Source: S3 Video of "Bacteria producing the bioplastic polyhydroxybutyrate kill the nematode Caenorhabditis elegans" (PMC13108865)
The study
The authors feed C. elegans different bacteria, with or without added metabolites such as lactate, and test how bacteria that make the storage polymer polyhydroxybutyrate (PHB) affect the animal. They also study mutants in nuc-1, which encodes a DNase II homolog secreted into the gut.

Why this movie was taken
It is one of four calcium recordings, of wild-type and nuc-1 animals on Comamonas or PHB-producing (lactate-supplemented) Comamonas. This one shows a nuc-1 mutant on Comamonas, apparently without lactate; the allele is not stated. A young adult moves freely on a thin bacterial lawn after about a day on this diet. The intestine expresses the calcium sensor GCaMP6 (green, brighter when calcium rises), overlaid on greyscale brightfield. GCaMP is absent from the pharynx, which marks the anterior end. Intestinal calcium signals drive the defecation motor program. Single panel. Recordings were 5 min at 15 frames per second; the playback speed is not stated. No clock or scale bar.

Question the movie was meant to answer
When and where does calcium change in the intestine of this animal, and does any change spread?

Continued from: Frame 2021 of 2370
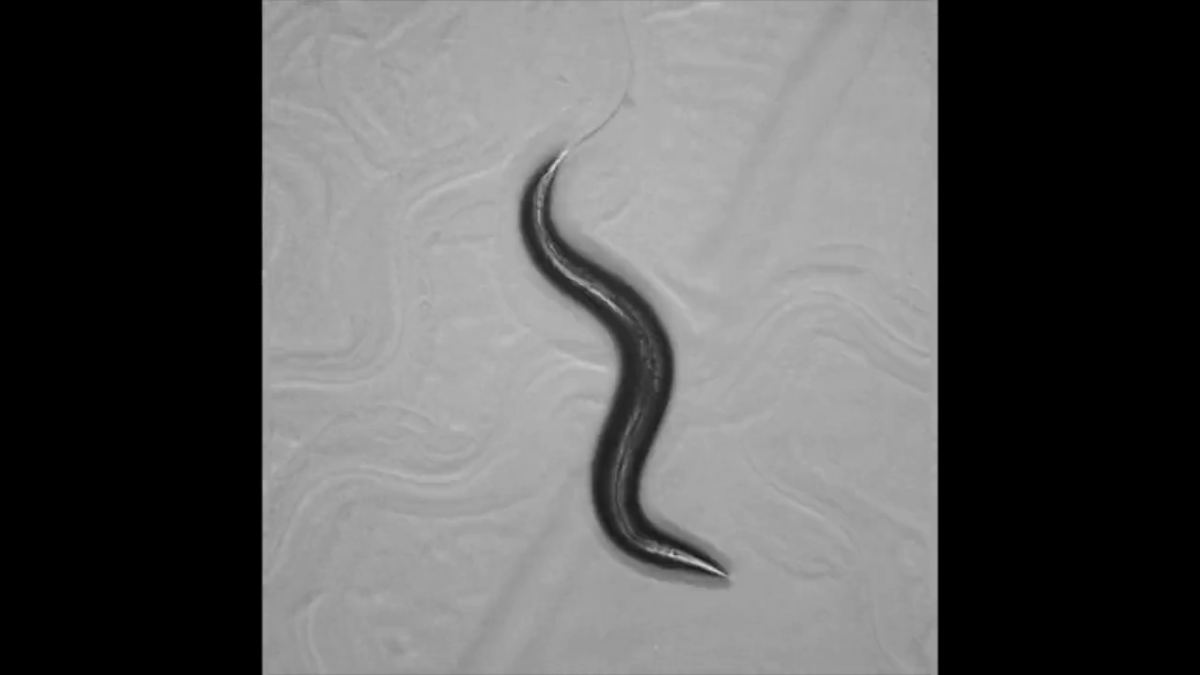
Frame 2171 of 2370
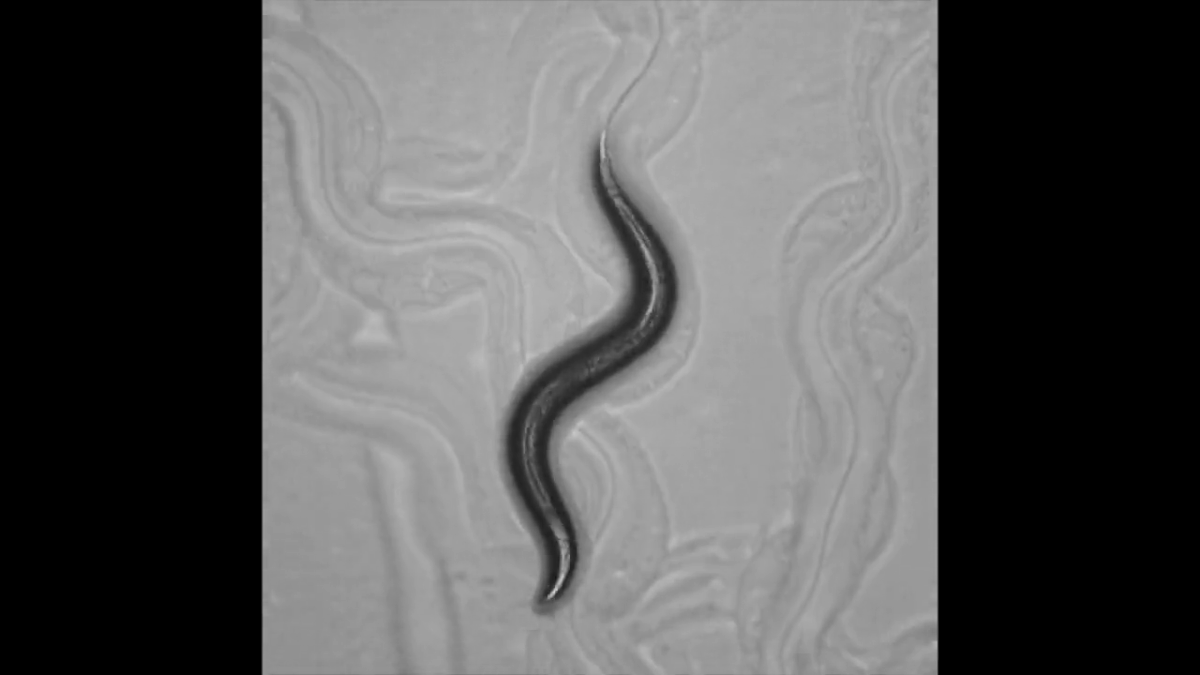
The intestine is in the quiet interval after its sixth pulse, with no sustained calcium rise for about 20 seconds. GCaMP stays undetectable along the gut, apart from barely visible specks just behind the pharynx at a few isolated moments. These vanish, so they are more likely brief local release or noise near the display threshold than the start of a seventh pulse.

The tail's late calcium signal has therefore faded without triggering another wave. During this pause, SERCA probably refills the endoplasmic reticulum while IP3 receptors regain sensitivity, although neither process is visible. The sixth anterior onset was about 42 seconds ago, still short of the earlier 46-53 second spacings, so the continued silence does not yet mean a missed cycle.

The worm crawls steadily head-first with regular body bends and does not reverse. Its locomotor muscles thus stay active while intestinal calcium is low, and the backing seen in several pulses is absent from this quiet interval.

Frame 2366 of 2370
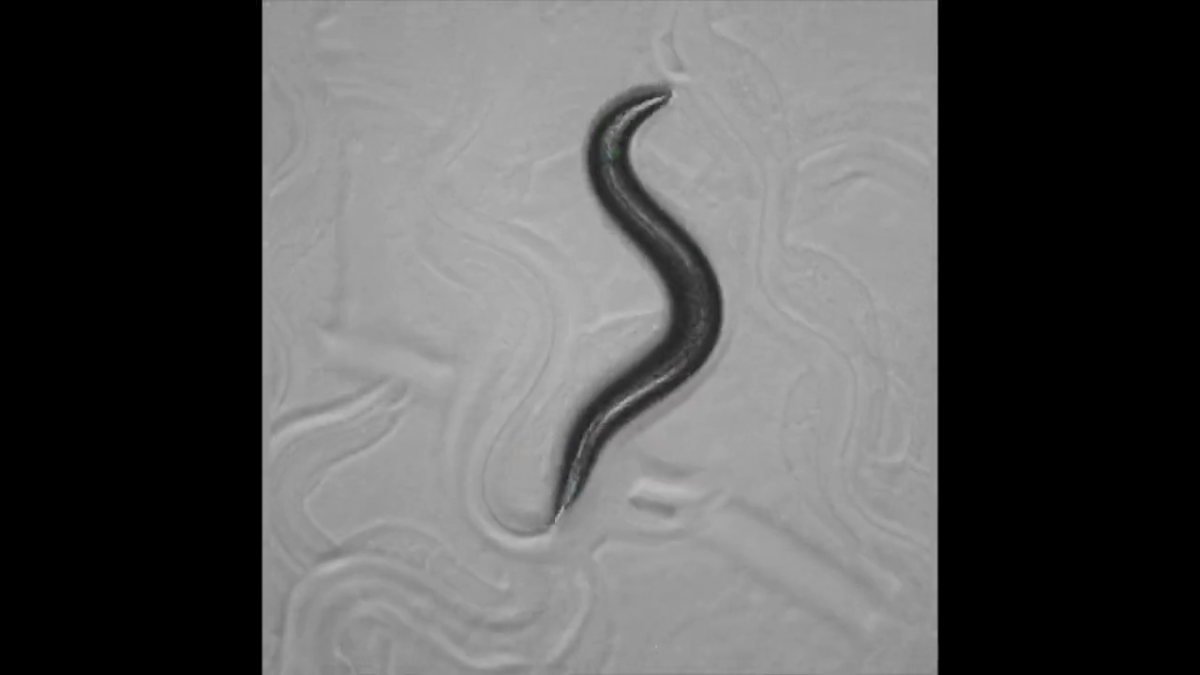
The intestine completes a seventh calcium pulse, again led from the front. The gut is still dark at first, then the cells behind the pharynx light up about 49 seconds after their previous onset, so the earlier silence was a normal interval with no missed cycle. A weak tail signal follows about 6 seconds later while the mid-gut stays dark. Both ends then strengthen, and after another 5 seconds GCaMP fills the gut within about a second: strong from tail to mid-body, weak and patchy behind the front cells, with the usual dark stretch between. This nearly full-length pulse is consistent with IP3-receptor release relayed through gap junctions, but it engages the anterior half less than any earlier pulse.

Recovery differs from recent pulses: within about 6 seconds of the peak the tail falls to darkness, while a faint trace persists at the front. Clearing order therefore varies more than onset order, in which the front has led six successive times.

The worm backs up as the tail first lights, and again from the wave peak, when the body is about 6% shorter. This second reversal covers more than a body length and ends in a sharp turn. In other work, backward movement is greatest just after the posterior contraction (PMC4657007), so the reversals are probably tied to the pulse, although the fourth and sixth had none.

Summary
The intestine works as a rhythmic calcium oscillator. In other work, IP3 receptors release calcium from the endoplasmic reticulum, gap junctions relay the signal between cells, and SERCA restores the stores, timing defecation. Times use the title card's four-times playback (7.5 frames per second), counted from the first recorded frame (about 120).

This *nuc-1* animal made seven calcium pulses. The first was near its peak as the recording opened. Later rises began near 35, 84, 132, 178, 231 and 280 s, 46-53 s apart. In these six, the first cells behind the pharynx rose first, the most posterior cells 6-9 s later, and the middle 1-11 s after that. Every pulse then lit nearly the whole gut, strongest from tail to mid-body and weaker in the anterior half, and the gut went dark between pulses.

The body shortened by about 5-8% at each of these six peaks, as expected if the posterior muscles contracted. A possible expulsion followed the fourth, fifth and sixth peaks by 3-4 s. The worm backed up during the second, third, fifth and seventh pulses. Recovery usually reached the front before the tail, but not in the first or seventh pulse.

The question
Timing is clear: rises recur about every 49 s, with dark intervals between them. Location is also clear: calcium rises first in the anterior cells (frames 385, 753, 1109, 1453, 1853, 2221), then in the tail cells while the middle is dark (453, 801, 1153, 1517, 1905, 2265).

Calcium does spread. The middle fills within about a second (461-469, 813-821, 1193-1201, 1597-1605, 1913-1921, 2301-2309), forward from the tail and, most clearly in the sixth pulse, also backward from the front. A continuous full-length wave is unproven, because a short dark stretch near mid-body persists and signals below the display threshold are invisible.

The companion wild-type animal on the same bacteria also made seven pulses, about 46-47 s apart, with the front lighting before the tail. The lactate-fed *nuc-1* animal made only five, about 62 s apart. Rhythm and onset order on Comamonas therefore look normal in *nuc-1*, but one animal per condition cannot establish effects of NUC-1 or diet.

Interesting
Anterior lead. The front cells rose first in six successive pulses, although waves are described as starting posteriorly (PMC4657007). Wild type shows it too, so it is probably not caused by losing NUC-1. The front may be an early pacemaker, or have more sensor or clearer optics. Ratiometric imaging, with ablation of the front cells, would test this.

Weak anterior half and variable recruitment. At the peak, the anterior half gave about 0.3-0.6 of the posterior half's signal, against 0.9-1.2 in the wild-type animal. The delay from tail to middle ranged from 1 to 11 s. Coupling or excitability may be altered or variable, but sensor level, focus or overlying gonad could also explain the difference. More animals, with *inx-16* or *itr-1* (IP3 receptor) mutants, would help.

Reversals during pulses. Nearly all backward crawling (44 of 45 sampled moments) fell while gut calcium was raised, about half the recording. In other work, backward movement peaks mildly 8 s before the posterior contraction and strongly after it (PMC4657007). The fourth and sixth pulses had none, so the link is probabilistic; confidence is moderate. Triggering gut calcium optogenetically would test cause.

